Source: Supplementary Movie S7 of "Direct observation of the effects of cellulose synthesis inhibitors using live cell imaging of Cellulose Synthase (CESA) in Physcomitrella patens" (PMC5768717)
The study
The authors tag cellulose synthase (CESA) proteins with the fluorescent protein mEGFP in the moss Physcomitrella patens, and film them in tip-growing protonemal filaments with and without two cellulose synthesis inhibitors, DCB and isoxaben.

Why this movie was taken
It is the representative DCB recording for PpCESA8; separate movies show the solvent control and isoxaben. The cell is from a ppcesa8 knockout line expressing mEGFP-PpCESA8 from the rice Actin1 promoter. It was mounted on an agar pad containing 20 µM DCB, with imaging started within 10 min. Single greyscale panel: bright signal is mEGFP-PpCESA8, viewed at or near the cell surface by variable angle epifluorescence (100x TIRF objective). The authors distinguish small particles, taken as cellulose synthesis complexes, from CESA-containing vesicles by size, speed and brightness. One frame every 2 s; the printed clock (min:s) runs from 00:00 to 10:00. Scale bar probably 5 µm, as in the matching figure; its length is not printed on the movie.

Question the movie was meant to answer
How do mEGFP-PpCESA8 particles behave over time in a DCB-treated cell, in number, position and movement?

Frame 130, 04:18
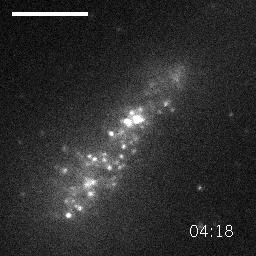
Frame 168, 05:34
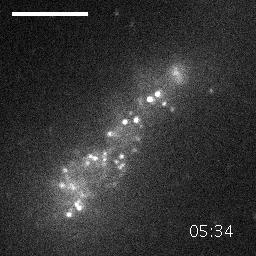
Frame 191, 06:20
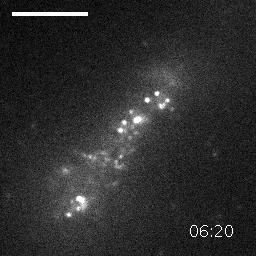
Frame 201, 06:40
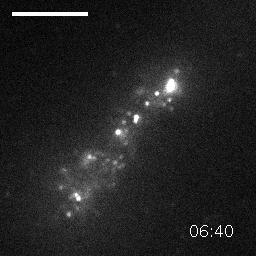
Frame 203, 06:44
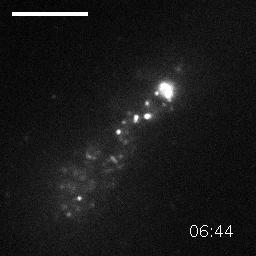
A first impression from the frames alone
One long-lived particle appears to creep slowly and steadily in one direction instead of being fully arrested. In the close-ups this particle can be followed almost continuously from about 03:24 to 10:00. Its position moves sideways across the cell in small steps that rarely reverse. By eye the shift is roughly 0.2 µm from about 04:34 to the end, and about 0.3 µm from 03:24 (if the bar is 5 µm), or roughly 0.04 to 0.05 µm/min. The compact particle about 0.75 µm away barely moves from about 08:16 to the end, and the surviving trio members shift much less over minutes, so whole-field drift does not explain it. The earlier notes treated such particles as fixed because each window was short. Inference: residual motion under DCB may be partly directed, as expected from very slow polymerization, and not only localization noise. Slow sliding of a tether or local wall strain would look similar.

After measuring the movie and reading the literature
Slow particle creep under DCB, partly shared motion
One cellulose-synthase spot in a drug-treated moss cell does creep about 0.2 µm in five and a half minutes, but part of that is motion shared with its neighbours, its own remaining speed is ordinary for that cell, and its raw speed equals the average the authors already published for this drug.

Cellulose synthase complexes glide because the cellulose they spin pushes them along, and DCB slows that glide. The first reader saw one spot creeping in one direction and proposed residual synthesis. Two tests the claim needs cannot be run: there is no fixed fiducial and no dose series. A third went partly against it: corrected for 28 tracks, this spot's directedness is p = 0.15 with whole-cell drift removed and 0.02 with local drift removed.

The creep itself is real. From frame 138 to the end the spot shifts 204 nm, 41 nm/min, and injected synthetic spots were recovered within about 3 nm/min. It is not steady. From 03:24 the total is about 0.39 µm, but that includes a fast departure from a bright row and a reversal before 04:34, and the later creep is flat at first and flattens at the end.

Much of it is shared. The median track drifts (-183, -70) nm in ten minutes; removing that leaves 126 nm. In f138-185 the spot does not move relative to its bright partner (-7±6 nm/min). In f210-283 it outruns two neighbours by 18±3 and 31±3 nm/min in x, and the neighbour called almost still moves 30 nm/min, though that comparison starts earlier than the reader's. After correction the spot ranks 10th or 6th of 28 in speed: it is ordinary.

As a population, 13 of 28 long tracks in this cell are more persistent than a random walk, 14 with local drift; isoxaben gives 4 of 18 and the solvent control 28 to 30 of 32. DCB and isoxaben do not differ significantly (p = 0.125 and 0.07). The control, at about 300 nm/min, shows the test finds ordinary gliding. So some residual persistence is seen in one DCB cell; its cause is untested. Corrected motion is axial, which fits slow synthase travel, but also axial wall strain, since tips keep growing in DCB. A vesicle-like origin is also open.

The paper already plots the residual speed: Fig. 5d gives 47±38 nm/min for CESA8 in DCB, and this spot sits at that mean. Incomplete arrest was also measured in Brachypodium and Arabidopsis (PMC5678151). What remains is a caution: the stated method has no drift correction, and in these two inhibitor movies removing shared motion lowers mean speed from 28 to 23 (DCB) and from 36 to 20 nm/min (isoxaben), in one cell each.

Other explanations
1) Whole-field drift only: about 5%. For: about half of the raw shift, no relative motion in f138-185. Against: excess 18±3 and 31±3 nm/min over two neighbours in f210-283.
2) Localization noise: under 1%. Scatter about 6 nm; injected static spots under 3 nm/min.
3) Axial wall strain or membrane flow: about 25%. For: corrected motion is axial and tips grow in DCB. Against: particles within about 1 µm differ by about 20-30 nm/min, and a linear field leaves about 40 nm/min unexplained. Not excluded.
4) Vesicle or tethered compartment and not a synthase complex: about 30%. For: it left a bright row faster than control synthase speed, and was very bright until about frame 190. Against: later compact and long-lived.
5) Identity switch at frames 125-137: about 10%; does not affect the f138-301 track.
6) Unbiased slow diffusion picked by eye: about 20%. For: Bonferroni 0.15 with leave-one-out drift. Against: 0.02 with local drift; 13-14 of 28 tracks persistent.
These overlap with the best explanation, which does not name a cause for the residual part, so percentages do not sum to 100.

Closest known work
PMC5768717 (source, opened): same movie, same mean residual speed; no test of direction, persistence or drift. PMC5678151 (opened): in Brachypodium 5 µM DCB halved mean CESA speed, and in Arabidopsis lowered it by about 35%, with drift correction when needed, against an earlier reported standstill in Arabidopsis (DeBolt 2007, cited there, not opened). Same: incomplete arrest by DCB. Differs: other species, higher residual speed, no per-particle persistence. PMC6161165 (passages opened): Arabidopsis tracking with drift correction; no DCB match found. Left as new: only the per-particle persistence and drift share, in one cell per condition.

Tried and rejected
Phase-correlation of local shifts failed on a library argument and was replaced by centroid separations (an earlier attempt, a check, failed on formatting). Gaussian fits of bright spots hit the width limit because display values saturate at 255, and brightness is rescaled between frames (background halves near frame 200), so intensity steps are not interpreted. An affine drift model did not remove the target's residual. The idea that persistence is stronger in DCB than in isoxaben was tested and not supported (Fisher p = 0.125, 0.07 with local drift). The claim that this particle is exceptional was tested and rejected (rank 10 or 6 of 28). S4 and S5 are 161 nm/px, so only speeds were taken: corrected 32±26 and 81±63 nm/min, against 149±87 in S3; that control value is below the paper's 262±80, so the tracker undercounts speed in these dense coarse movies. Cannot be run: pinned bead or fiducial, DCB dose series, replicate DCB cells for CESA8.

